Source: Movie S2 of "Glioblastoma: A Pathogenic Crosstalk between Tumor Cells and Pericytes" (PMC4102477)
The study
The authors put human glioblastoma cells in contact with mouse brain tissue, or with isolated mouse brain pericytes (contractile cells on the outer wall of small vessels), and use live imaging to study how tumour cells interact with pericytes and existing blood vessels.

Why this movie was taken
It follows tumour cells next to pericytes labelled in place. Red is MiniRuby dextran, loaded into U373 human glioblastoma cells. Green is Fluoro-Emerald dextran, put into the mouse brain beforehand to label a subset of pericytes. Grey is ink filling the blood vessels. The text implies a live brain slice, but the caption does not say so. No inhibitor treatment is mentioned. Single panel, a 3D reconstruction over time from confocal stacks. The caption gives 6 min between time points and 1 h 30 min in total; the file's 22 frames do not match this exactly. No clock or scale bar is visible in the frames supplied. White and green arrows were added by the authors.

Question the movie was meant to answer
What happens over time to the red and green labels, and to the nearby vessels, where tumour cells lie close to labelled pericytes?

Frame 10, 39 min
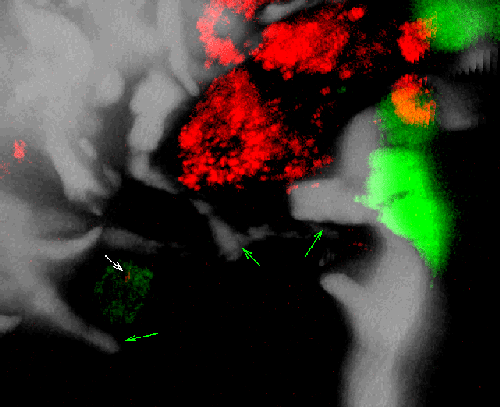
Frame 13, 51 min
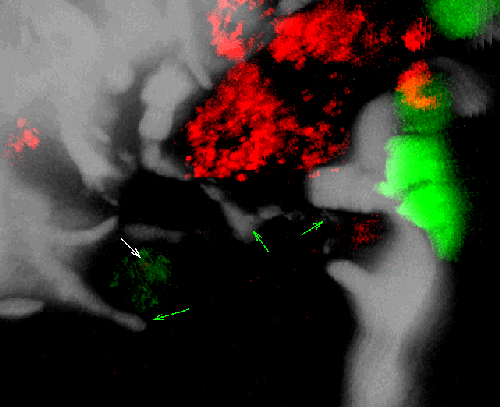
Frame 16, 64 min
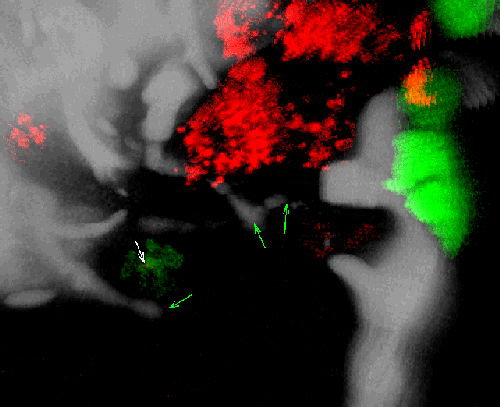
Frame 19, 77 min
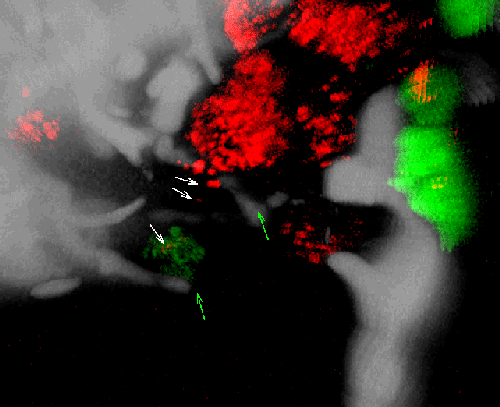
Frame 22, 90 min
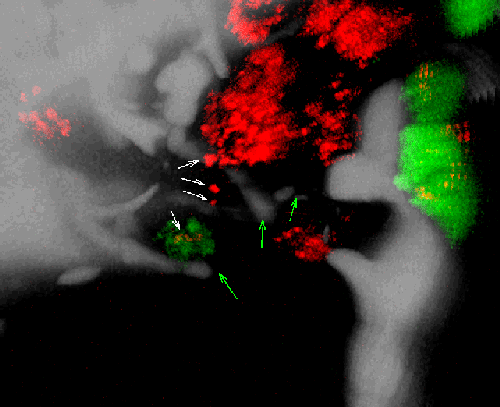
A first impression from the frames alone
Granule line may be material left behind by a receding tumour edge, not a process reaching forward. Seen: one granule lies just beyond the mass at 60 min, is clear of it by 73 min, elongates at 81 min and rounds again, with a fainter speck beyond it; by 90 min several granules line up. The granule scarcely travels while the mass recedes and the pericyte approaches. Inference: a granule that stays put while the cell edge withdraws suggests a retraction fibre or shed vesicles anchored to the thin vessel or matrix. Known from other work: migrating cells can leave vesicle-bearing retraction fibres that neighbouring cells take up. That would be a different transfer route from an advancing protrusion. The brief elongation could be tension in a thin tether.

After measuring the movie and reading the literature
Red granules near pericyte: tumour-edge retraction not shown
In one event in one movie, a bright red granule separates from a tumour mass and lines up with a fainter one towards a pericyte, but the tumour edge pulls back only slightly while the 3D view itself appears to turn, so the movie does not show that the material was left behind by retraction.

The question is whether red granules between a glioblastoma mass and an isolated pericyte were left behind as the tumour edge withdrew, rather than carried forward. The deciding test, depth-resolved tracking with a membrane marker, cannot be run on this rendered movie. The evidence is one event: one bright granule and one faint speck.

The granules are real. The bright one is clear of the mass in 5 of 5 frames from 73 to 90 min; the speck is clear in 4 of 5. The bright granule shifts only about 4 px on screen in that time, as the first reader said, but about 8 px from 69 min.

The retraction reading needs three things. First, one granule from 60 min onwards: improbable, since the 60-min speck is 24 px away from, and five to six times dimmer than, the body that separates later. Second, a receding edge: there is a small one, 2-3 px from 73 to 90 min and 3-6 px from 64 min, in 6 of 6 settings of a measure that recovers synthetic shifts. But the whole tumour body and the nearby vessel rise too, and relative to either the granule moves outwards further than the edge moves inwards. Third, elongation by tension at 81 min: the granule was longer earlier; only its axis swung.

The view also appears to turn. Landmarks move with parallax, fitted by a rank-3 model to 3.4 px, or by a rigid rotation of about 37 degrees to 4 px. A motionless granule fits the late frames to 0.2 px, but only at a depth beyond the landmarks; within their range it misfits by 4.7 to 12.2 px depending on the interval, and the speck misfits by 8-12 px. Ordinary landmarks misfit by up to 22 px, so neither advance nor immobility is established.

Red label exceeded control areas in the pericyte by 17 min, before the bright granule separated, so the granule does not explain that early signal; the later rise remains open.

The source describes this movie as an extension transferring material. It reports retraction, shedding and pericyte uptake in co-culture, and a retracting extension in a slice without shedding. Migrasomes in cultured glioblastoma cells are known. What would remain new is retraction-linked stranding in tissue, which is untested here. I put retraction at about 15%, an advancing extension at 30%, and an undetermined fragment or varicosity in a changing view at 55%.

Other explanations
1) Left behind by a retracting edge (reader): about 15%. For: slight edge recession in 6 of 6 settings; small granule shift on screen; the authors show retraction with shedding in culture. Against: in both reference frames available the granule moves outwards more than the edge moves inwards (frames 18-22: relative to mass body, granule +4.4 px, edge -0.7 to -1.7; relative to vessel top, granule +6.8, edge +0.7 to +1.7, i.e. outwards). No tether visible, though dextran need not reveal one. No uptake of these granules seen.
2) Authors' advancing extension with beads: about 30%. For: the same relative motions; granule and speck in line by 90 min. Against: no continuous process seen; depth unknown; misfit to a static scene is within calibration error.
3) View tilt alone exposing pre-existing bodies: contained in the best explanation, not excluded.
4) Noise: <1% for the bright granule; the speck in frame 20 alone is at background.
5) These granules as source of the pericyte's earlier red: unlikely. Red in the pericyte disc is above all four control discs from 17 min (15 px against 0-2) and 49-57 px at best by 34-43 min, but fluctuates (28 px at 47 min, 35 at 64) and reaches 141 px at 90 min; later rise is not explained either way.

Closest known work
Nearest, opened: PMC4102477 (the source). Same: glioblastoma protrusions retract, shed terminal varicosities, and pericytes can take them up. Differs: shown in co-culture; Movie S2 itself is captioned as an extension. What would be left as new is only retraction-linked stranding in brain tissue, which is not demonstrated here. PMC10826056 (opened, passages): migrasomes on retraction fibres of cultured U87MG/LN229 cells; no pericyte or slice in the passages returned. Abstracts only: PMC11473597, PMC9817827 (migrasome reviews, uptake by neighbours), PMC9408771 (glioblastoma-pericyte contact), PMC9256725 (tunnelling nanotubes in brain pericytes). Checks.

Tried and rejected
One track from 60 to 90 min: rejected on position and brightness. Patch phase correlation for drift: inconsistent. Edge in fixed columns without masking: contaminated by the granule; its masked replacement fails in frames 20-21 for the left columns because the mass breaks into pieces, so only end-frame comparisons are used. Left vessel tip track: NCC 0.06 early, dropped from the rigid fit, kept for frames 8-22. Late corridor red counts: include granules and mass edge. My first draft said the edge change was 1-3 px and that at least half the gap came from the granule; the masked test gives 2-3 px and roughly half (3-6 px over the longer window).

